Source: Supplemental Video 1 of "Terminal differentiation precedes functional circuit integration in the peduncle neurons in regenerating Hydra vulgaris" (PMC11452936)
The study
The authors made a transgenic Hydra vulgaris line to record neural activity and the identity of one neuron type together, in uninjured animals and during regrowth of the foot end after amputation.

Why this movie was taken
It is part of the uninjured baseline. The foot (peduncle) of a behaving animal, held between coverslips 100 µm apart, is filmed by SCAPE light-sheet microscopy at about 1.3 volumes per second. Green is GCaMP7s, a calcium indicator in all neurons (brighter when calcium rises). Magenta is nuclear tdTomato, marking ec5 peduncle neurons. Three projections of the same volume are shown: XZ (top left), YZ (top right), XY (bottom left). Scale bar 200 µm. Playback is 1X; no clock is printed.

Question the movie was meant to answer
In an uninjured foot, how does calcium activity in the neurons vary over time, between cells and with the animal's movement?

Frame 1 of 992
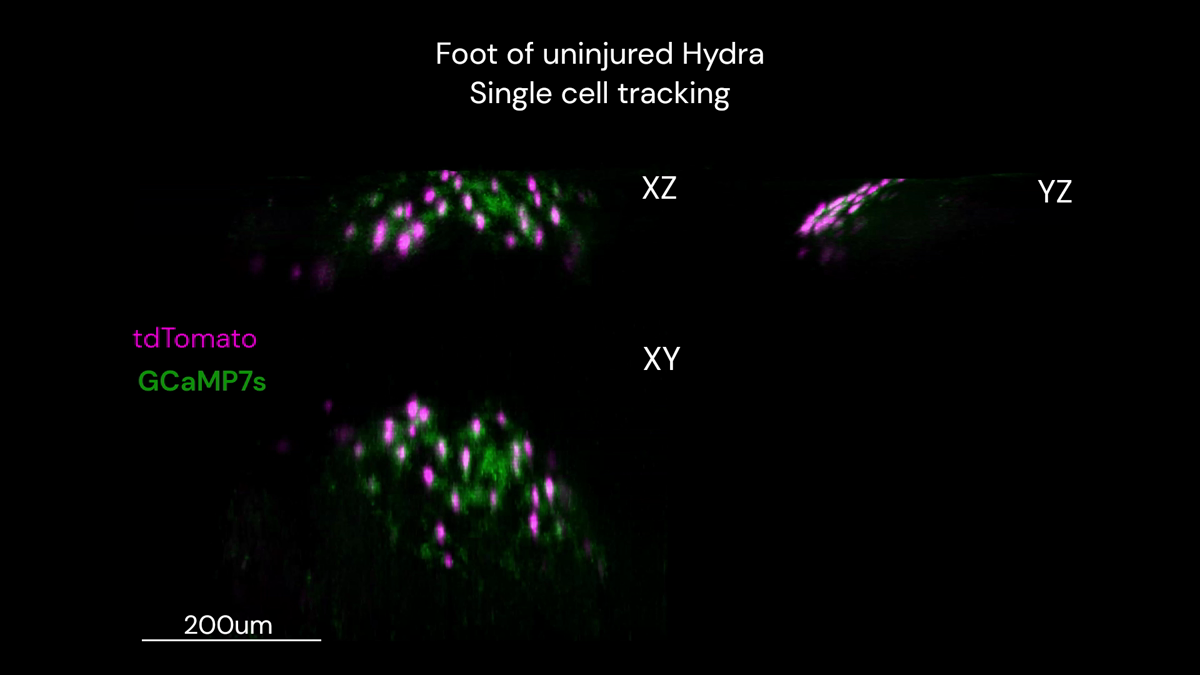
The Hydra foot is a hollow tube of two epithelial layers, the outer ectoderm and inner endoderm, whose cells are themselves muscular and are coordinated by diffuse nerve nets with no central brain. The ec5 neurons are the ectodermal neuron type of the peduncle. In other work they express the Hym-176 neuropeptide genes and form a single coactive motor circuit: they fire together and longitudinal contraction of the foot follows (PMC8144215). Because GCaMP7s is in all neurons and nuclear tdTomato only in ec5, the experiment can ask whether ec5 cells fire in unison, whether other neurons behave differently, and how both relate to movement.

Here roughly two dozen ec5 nuclei lie spaced through a thin, curved sheet beneath the foot's surface, seen edge-on in YZ, as expected for an ectodermal net wrapped around the tube. GCaMP7s is bright over most of the net: it overlaps nearly all the detectable ec5 nuclei, at uneven strength, and fills patches between them, which are probably neurites, surrounding cytoplasm or non-ec5 neurons. Calcium is therefore probably raised across the ec5 population, as during or just after shared firing, although a single frame cannot fully separate activity from resting fluorescence or show whether the foot is contracting.

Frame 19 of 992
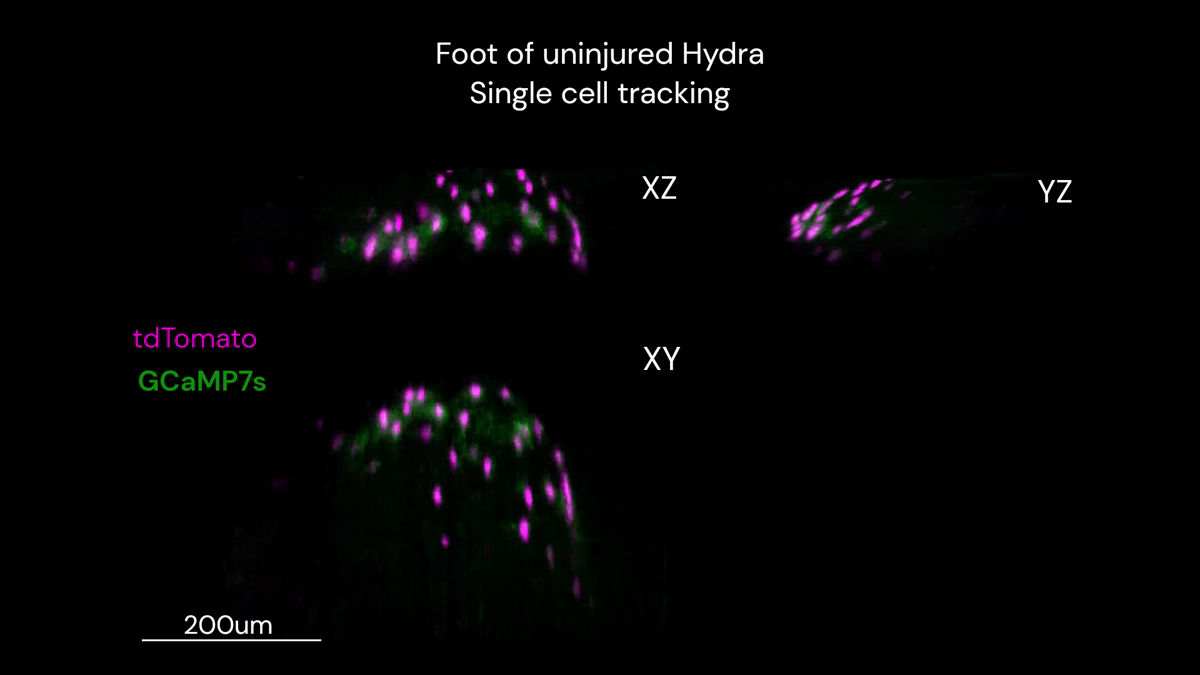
The foot changes shape while calcium across the neuron sheet falls. GCaMP7s fades progressively from the first volumes onward, both over the ec5 nuclei and in the diffuse patches between them, whereas nuclear tdTomato stays bright, so loss of focus alone does not explain it. The net is probably returning toward rest after shared activity that was under way when the movie began, though GCaMP7s bleaching could contribute.

Meanwhile the central ec5 nuclei shift about 40 µm toward the rounded end, probably the basal disc, while nuclei on one flank line up along the edge and the sheet opens in depth in YZ. This uneven displacement suggests the tube bends or rolls between the coverslips as its muscle tone changes, rather than simply shortening. No ec5-wide calcium rise accompanies it, so the movement may be passive relaxation or driven from elsewhere.

Early on, one isolated GCaMP7s spot without tdTomato flashes away from the ec5 field and soon disappears, probably a non-ec5 neuron firing independently.

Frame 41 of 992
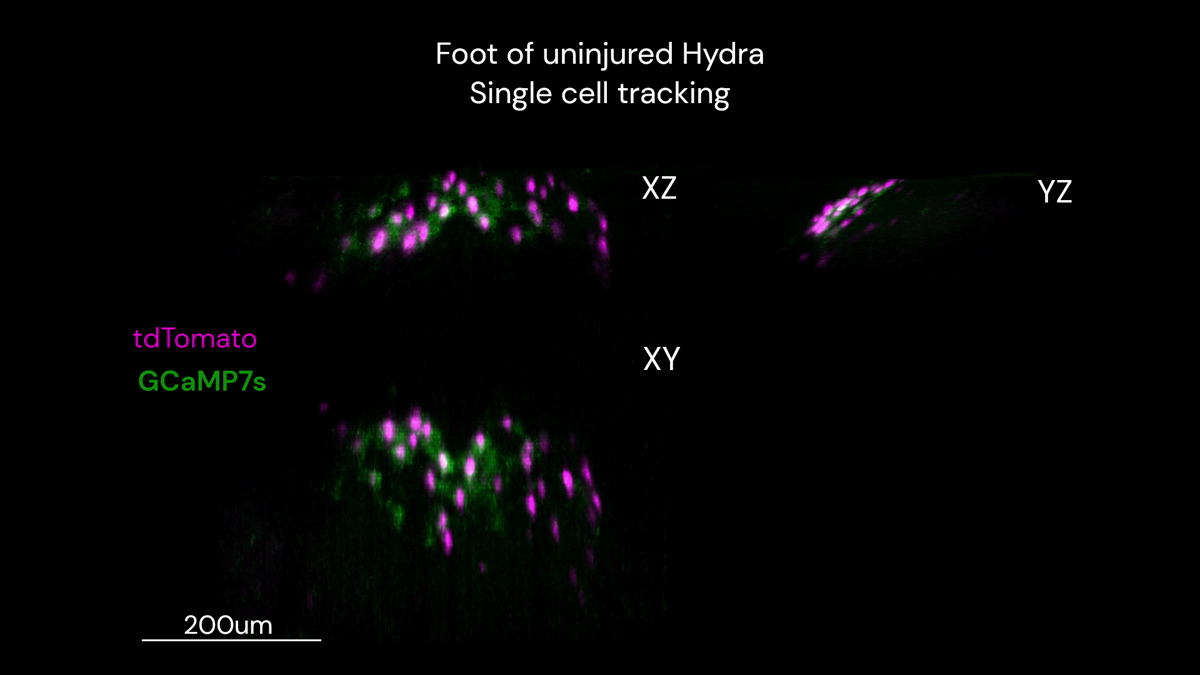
The foot end is now drawing in on itself, and calcium rises in part of the net as it does so. The central ec5 nuclei at the rounded end move back toward the body by about 55 µm, while those to one side move roughly half as far, leaving a notch. Nuclei farther up the peduncle first shift toward the end, so the central sheet shortens. Contracting ectodermal muscle would do this, although the sheet also steepens in YZ, so tilting probably contributes.

GCaMP7s over the central ec5 cells begins to recover as the movement reverses: its steepest step comes while these cells have moved back no more than about 10 µm, and most of the retraction follows. Signal then keeps building around the notch, where one or two ec5 cells become brightest, and patches without tdTomato appear on one flank, probably non-ec5 neurons or neurites. About half of the ec5 cells gain signal, while cells on the opposite flank fade, so this is a partial recruitment rather than a unified burst. The recovery argues against bleaching as the main cause of the earlier fade, though crowding of the sheet and a brighter GCaMP7s background late on may exaggerate the rise.

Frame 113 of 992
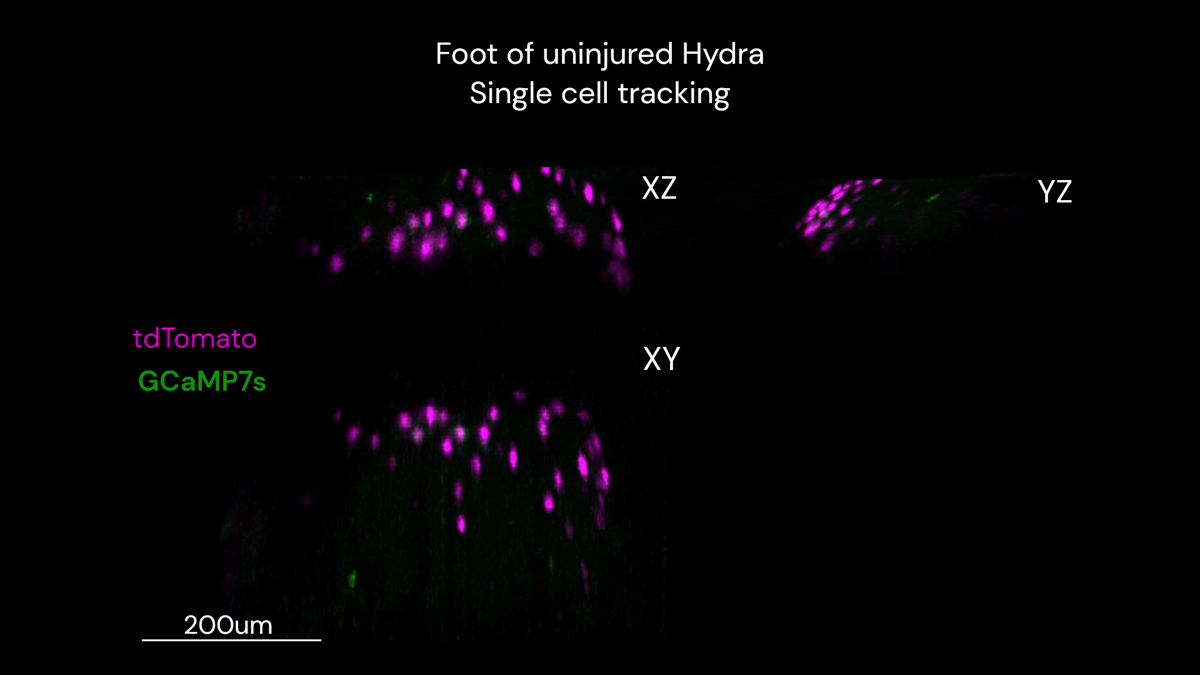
The foot finishes drawing in and then re-extends, while calcium in the net falls ahead of this relaxation. The ec5 nuclei around the notch move roughly another 40 µm toward the body as GCaMP7s is already fading, hold briefly, then return toward the foot end by about 70 µm, nearly erasing the notch. Because the signal fades while the sheet is still folded, crowding cannot be the main source of the earlier rise. One reading is that neural drive wanes and the muscle relaxes with a lag, but the order alone does not show that these neurons drive it.

Calcium falls unevenly: one side of the notch dims first, while several ec5 cells and the patches beside them on the other side stay elevated longer. By the end only a couple of ec5 nuclei overlap faint signal. As the net quiets, an elongated cell without tdTomato lights up farther up the peduncle, probably a non-ec5 neuron active separately from the ec5 group.

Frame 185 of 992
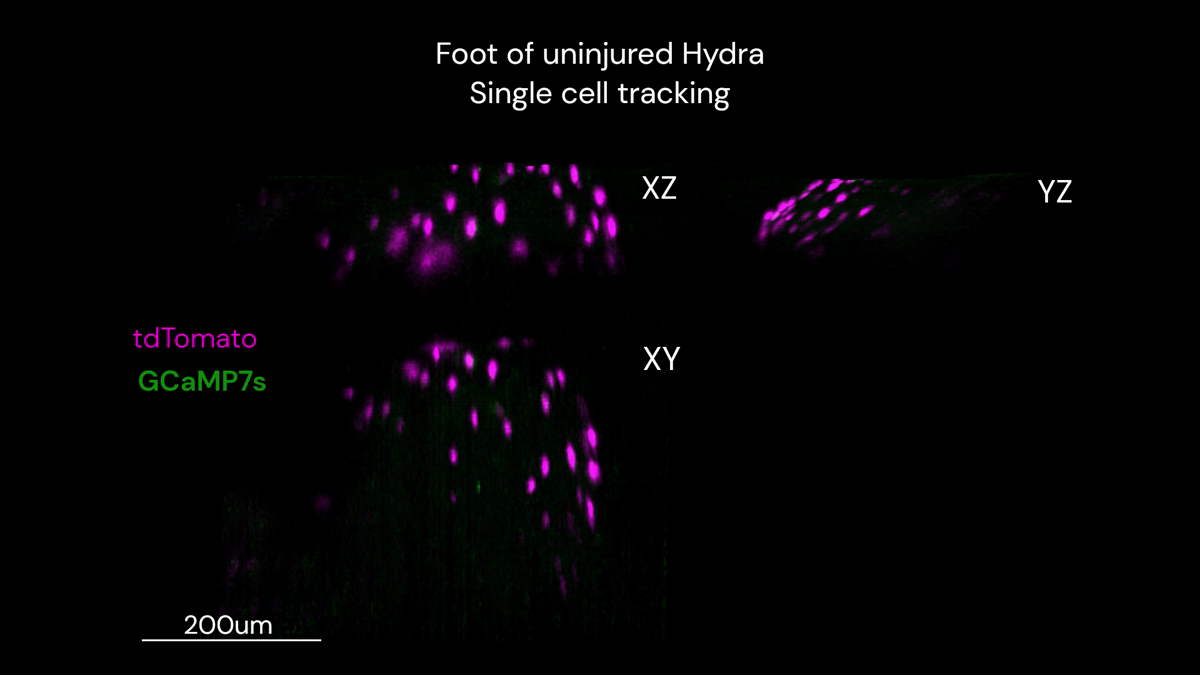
The foot continues to lengthen while its neurons stay mostly quiet, as expected if contractile drive has ended and muscle tension is decaying. Central ec5 nuclei advance about another 70 µm toward the foot end, fast at first and then progressively slower. Nuclei farther up the peduncle move roughly half as far and stop sooner, so the spacing along the central sheet grows. One flank barely advances, and YZ shows a longer, shallower sheet. The tissue is therefore stretching and unfolding rather than merely sliding. Elastic recoil of the mesoglea or endodermal circular muscle could power this; the movie cannot separate them.

The elongated tdTomato-negative cell loses its calcium signal early, so its activity was brief. Of the two ec5 cells still overlapping GCaMP7s, one fades early, while its neighbour stays visible and appears slightly brighter late on, with most other ec5 cells dim. That cell may be active on its own, or simply express more indicator. No ec5-wide rise accompanies the extension.

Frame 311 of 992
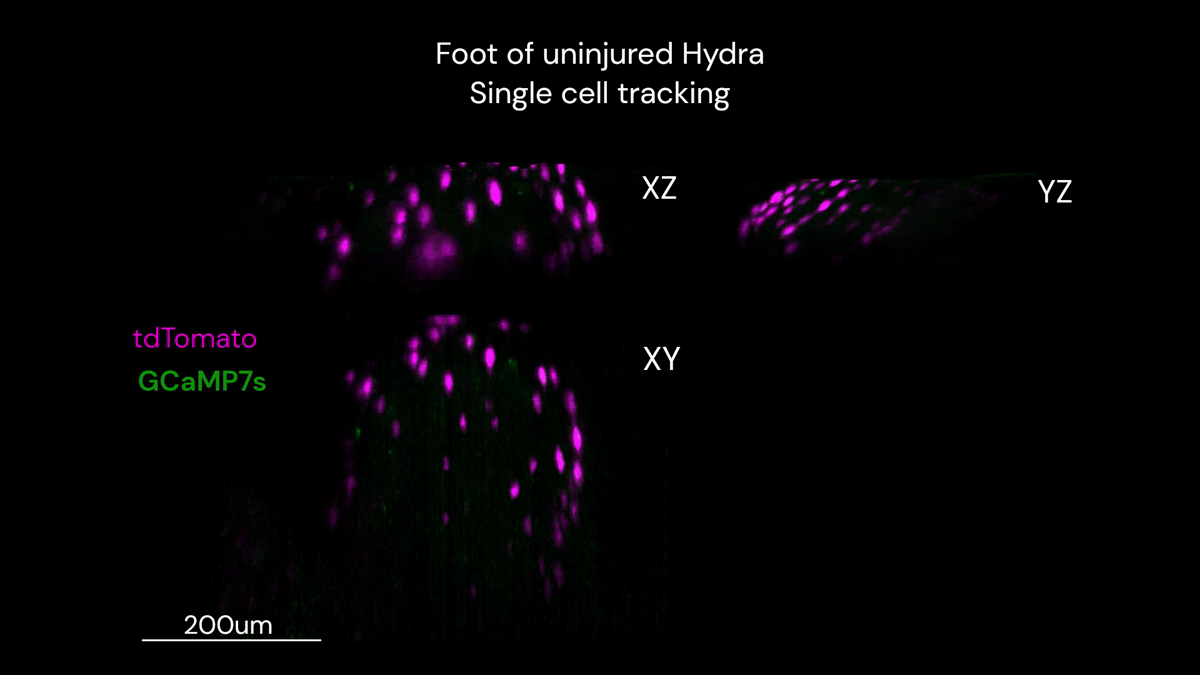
The foot keeps elongating, but more slowly and not without interruption, and now narrows as it does so. The most distal ec5 nuclei advance about 15-20 µm toward the foot end, nuclei farther up the central sheet move about 10-20 µm the other way, and the flank nuclei move inward on both sides. YZ shows a longer sheet. A tube that thins as it lengthens suggests squeezing by endodermal circular muscle, which runs around the body, although passive recoil at nearly constant tissue volume, or slight rolling, could look similar.

Twice, early and again about two-thirds through, the ec5 net shows a weak shared calcium rise. Each appears abruptly, within one volume, in about half of the detectable ec5 nuclei, is clearest in a flank pair and the distal centre, reaches only a few percent of full display brightness and decays over several volumes. Distal advance stalls after the first, and the distal cells slip back about 3 µm after the second. The circuit may therefore be recruited feebly during elongation and briefly oppose it, though two cases do not prove this.

A compact tdTomato-negative spot on the opposite flank also flares and dims, with a weaker spot there at the end, probably one non-ec5 neuron firing sporadically. No full ec5 burst interrupts the extension.

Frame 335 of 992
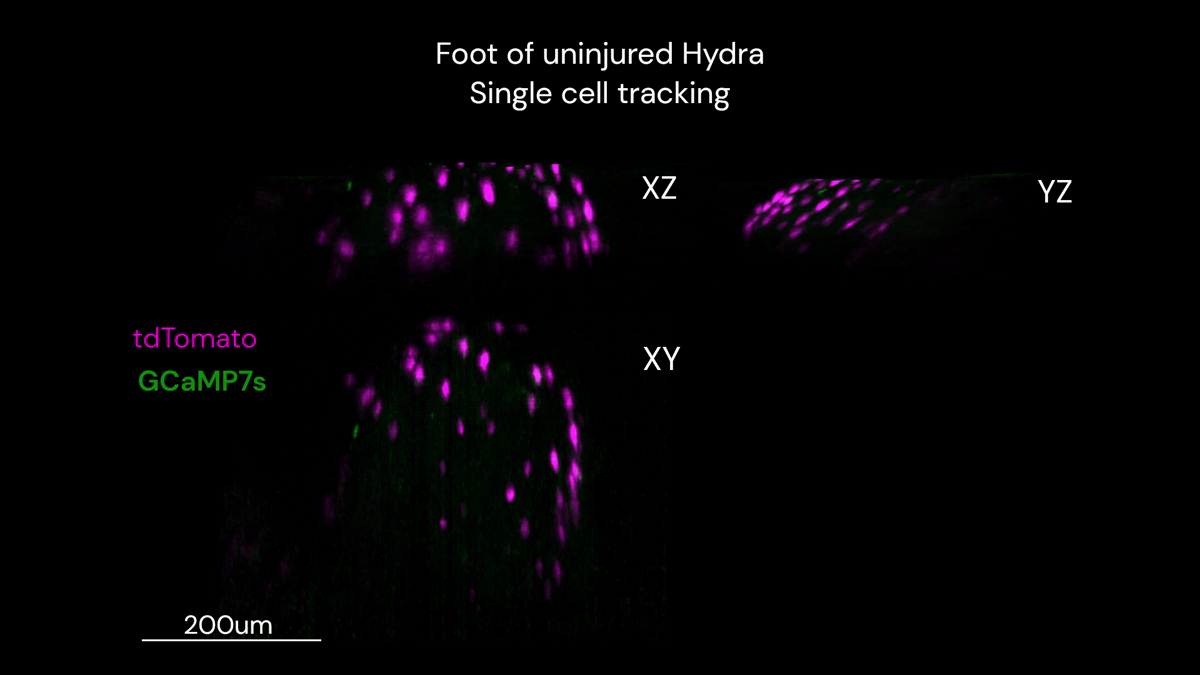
The foot stops elongating and begins a small reversal, just after a weak calcium rise shared by part of the ec5 net. The central ec5 nuclei hold nearly still at first, then move about 5-10 µm back toward the body late on. On one flank they retreat about 10 µm and some deeper ones dim, while the opposite flank barely moves or edges toward the foot end. That asymmetry suggests a slight bend or roll, perhaps from uneven muscle tone, more than a symmetric contraction.

Faint GCaMP7s appears within one volume over several distal ec5 nuclei and the flank that barely moves, while the nuclei are still stationary; the retreat becomes visible two to three volumes later. It resembles the two weak shared rises during the preceding elongation. Calcium leading movement suggests weak recruitment of the ec5 circuit ahead of a slight contraction, but the rise is small and most cells stay dim, so cause is not shown.

The compact tdTomato-negative spot on the retreating flank brightens again, peaks before the main movement and then declines slightly. Its repeated flares support a sporadically active non-ec5 neuron independent of the ec5 group.

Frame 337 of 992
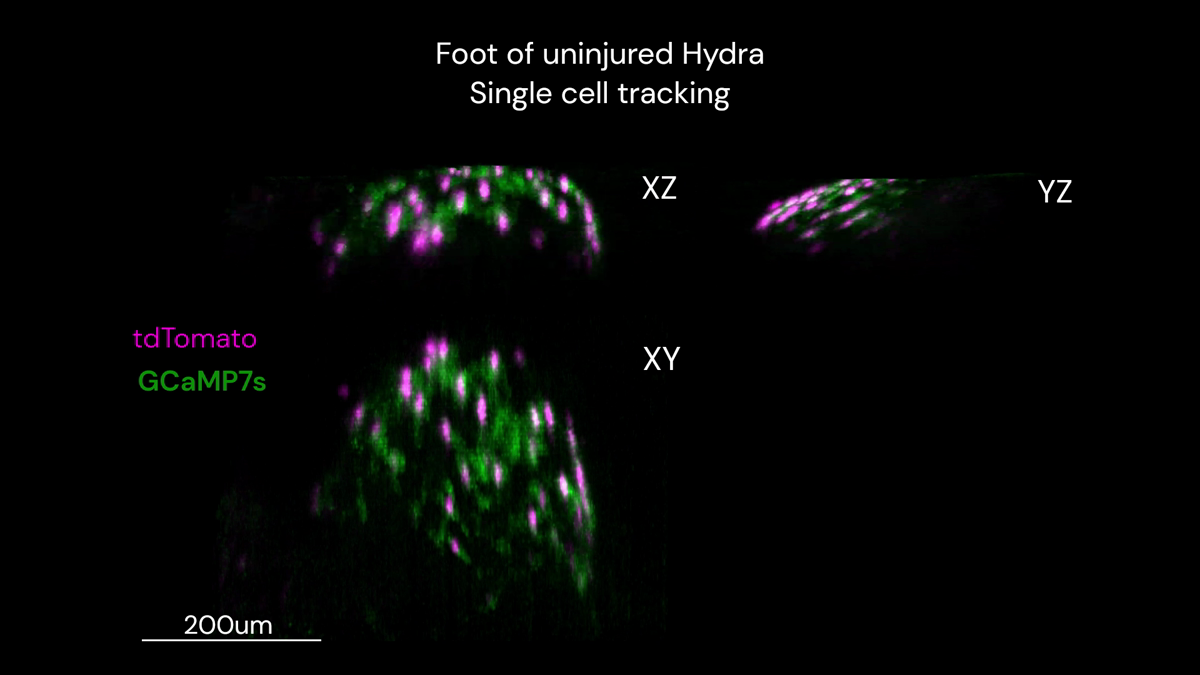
The ec5 network now fires almost in unison as the foot contracts, the clearest sign so far of a contraction pulse. Between consecutive displayed volumes, GCaMP7s jumps from near-dark to strong across the sheet. It overlaps more than nine in ten of the detectable ec5 nuclei and fills patches between them, probably neurites, surrounding cytoplasm or non-ec5 neurons. A few flank nuclei show little signal, so participation or detection is incomplete.

Central and mid-sheet ec5 nuclei retreat about 35-50 µm toward the body, while the uppermost move only about 25 µm, so their spacing shrinks and the flanks spread slightly: the tube shortens and widens, as contracting longitudinal ectodermal muscle would make it do. The most distal nuclei lag at about 25-35 µm, possibly because different planes of a volume are sampled at slightly different moments. This modest compression cannot explain so large a GCaMP7s rise.

Such abrupt synchrony fits a coactive ec5 circuit; in other work peduncle neurons are joined by innexin-2 gap junctions that could let them fire together (PMC3882753). It contrasts with the earlier local rise. Calcium and shortening appear together at this sampling rate; elsewhere contraction usually follows ec5 spikes by less than 0.4 s (PMC8144215), too short to resolve here.

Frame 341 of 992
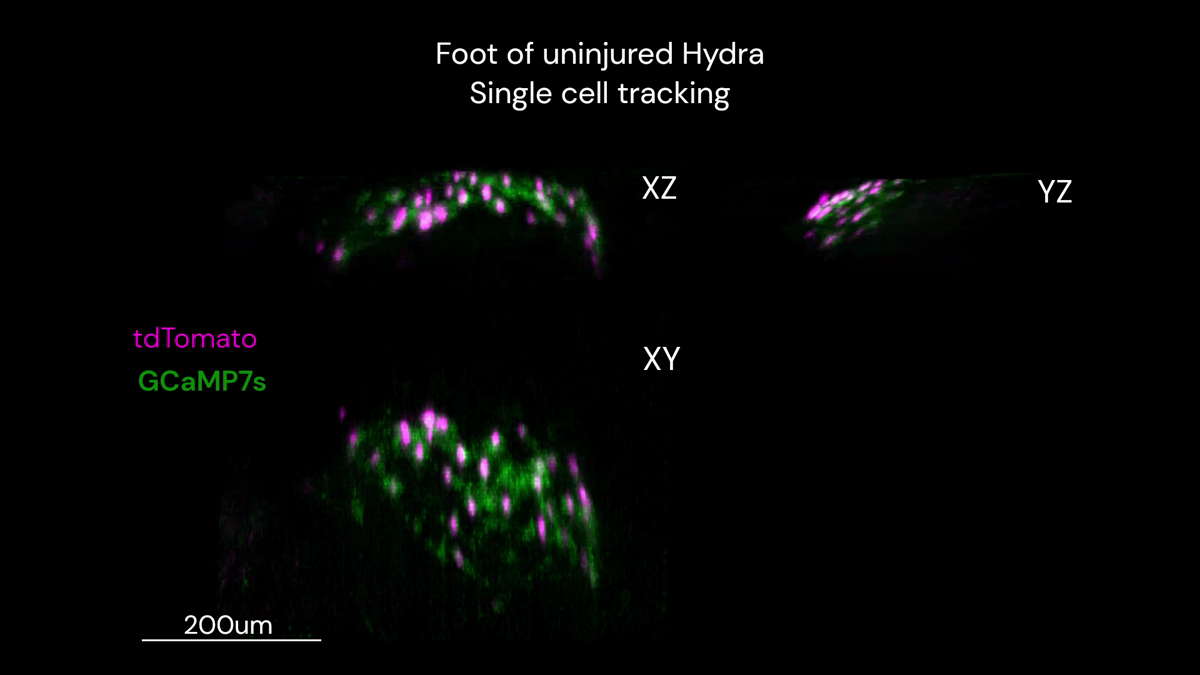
The foot shortens strongly while the neurons' calcium stays high, so the synchronized firing is followed by a larger, sustained muscle contraction. The most distal ec5 nuclei retreat another 75-90 µm toward the body and mid-sheet nuclei about 35-65 µm, but those farther up the peduncle and on the flanks move only about 15-30 µm. The central sheet loses roughly a quarter of its length, and the rounded end flattens with a shallow dip. This graded compression, also seen in YZ, fits shortening longitudinal ectodermal muscle rather than the whole foot sliding.

GCaMP7s still overlaps many ec5 nuclei and the patches between them, but is slightly weaker in places, mainly up the peduncle, despite the crowding. Most shortening therefore follows the initial calcium jump, which fits neural drive leading muscle force, though it does not prove ec5 causes it. The persistence could reflect repeated spikes too close to resolve, or GCaMP7s decaying slowly after one.

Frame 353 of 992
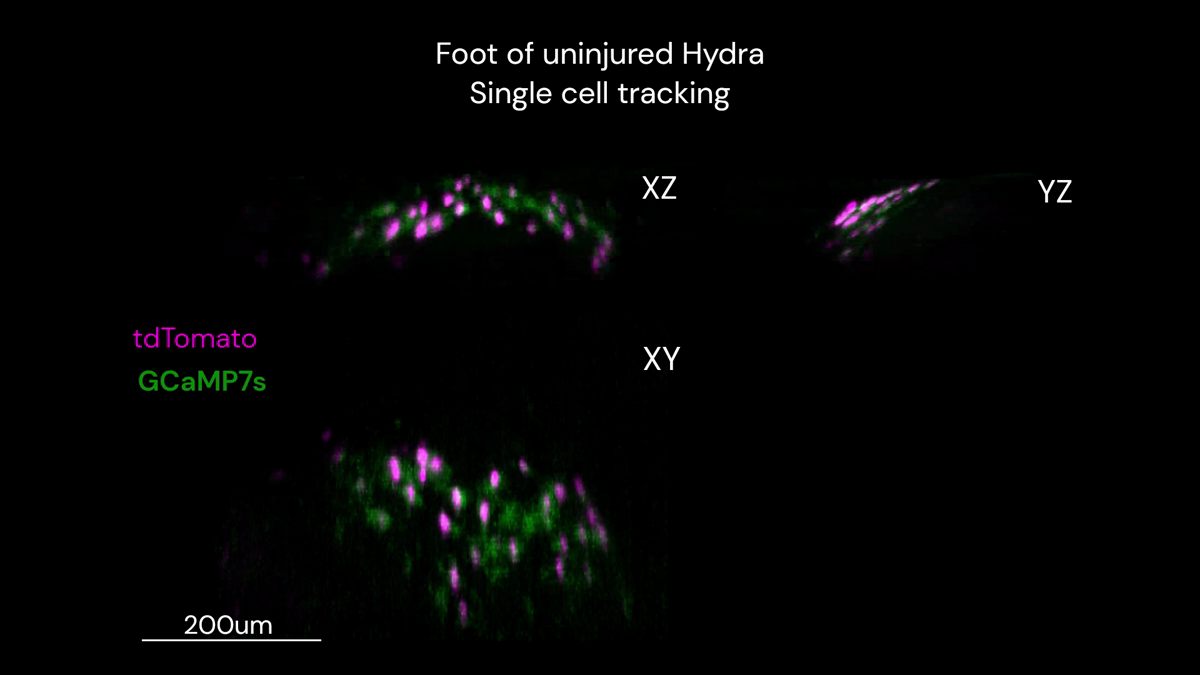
The contraction burst probably delivers a second, weaker pulse here, and the foot is drawn farther toward the body. At first GCaMP7s wanes across the net while the ec5 nuclei nearly stop. It then rebrightens within one volume over most ec5 cells and the patches between them, about four volumes (roughly 3 s) after the first jump. The nuclei move about 10 µm in that volume and some 30 µm in the next, as calcium declines again. This fade and shared recovery suggests successive pulses, with calcium decaying between them, rather than one long discharge.

The mechanics differ from the first pulse. Nuclei farther up the peduncle move about 50-60 µm toward the body and the most distal ones about 40-45 µm, so the central sheet lengthens slightly. The foot is probably being pulled by shortening higher in the column, outside this view. In other work only the foot circuit fires at burst onset, and later spikes are shared with the body-column circuit (PMC8144215), which would fit. The flanks retreat less, about 20-25 µm, and spread apart, while YZ shows a shallower sheet, so some flattening or tilting likely contributes.

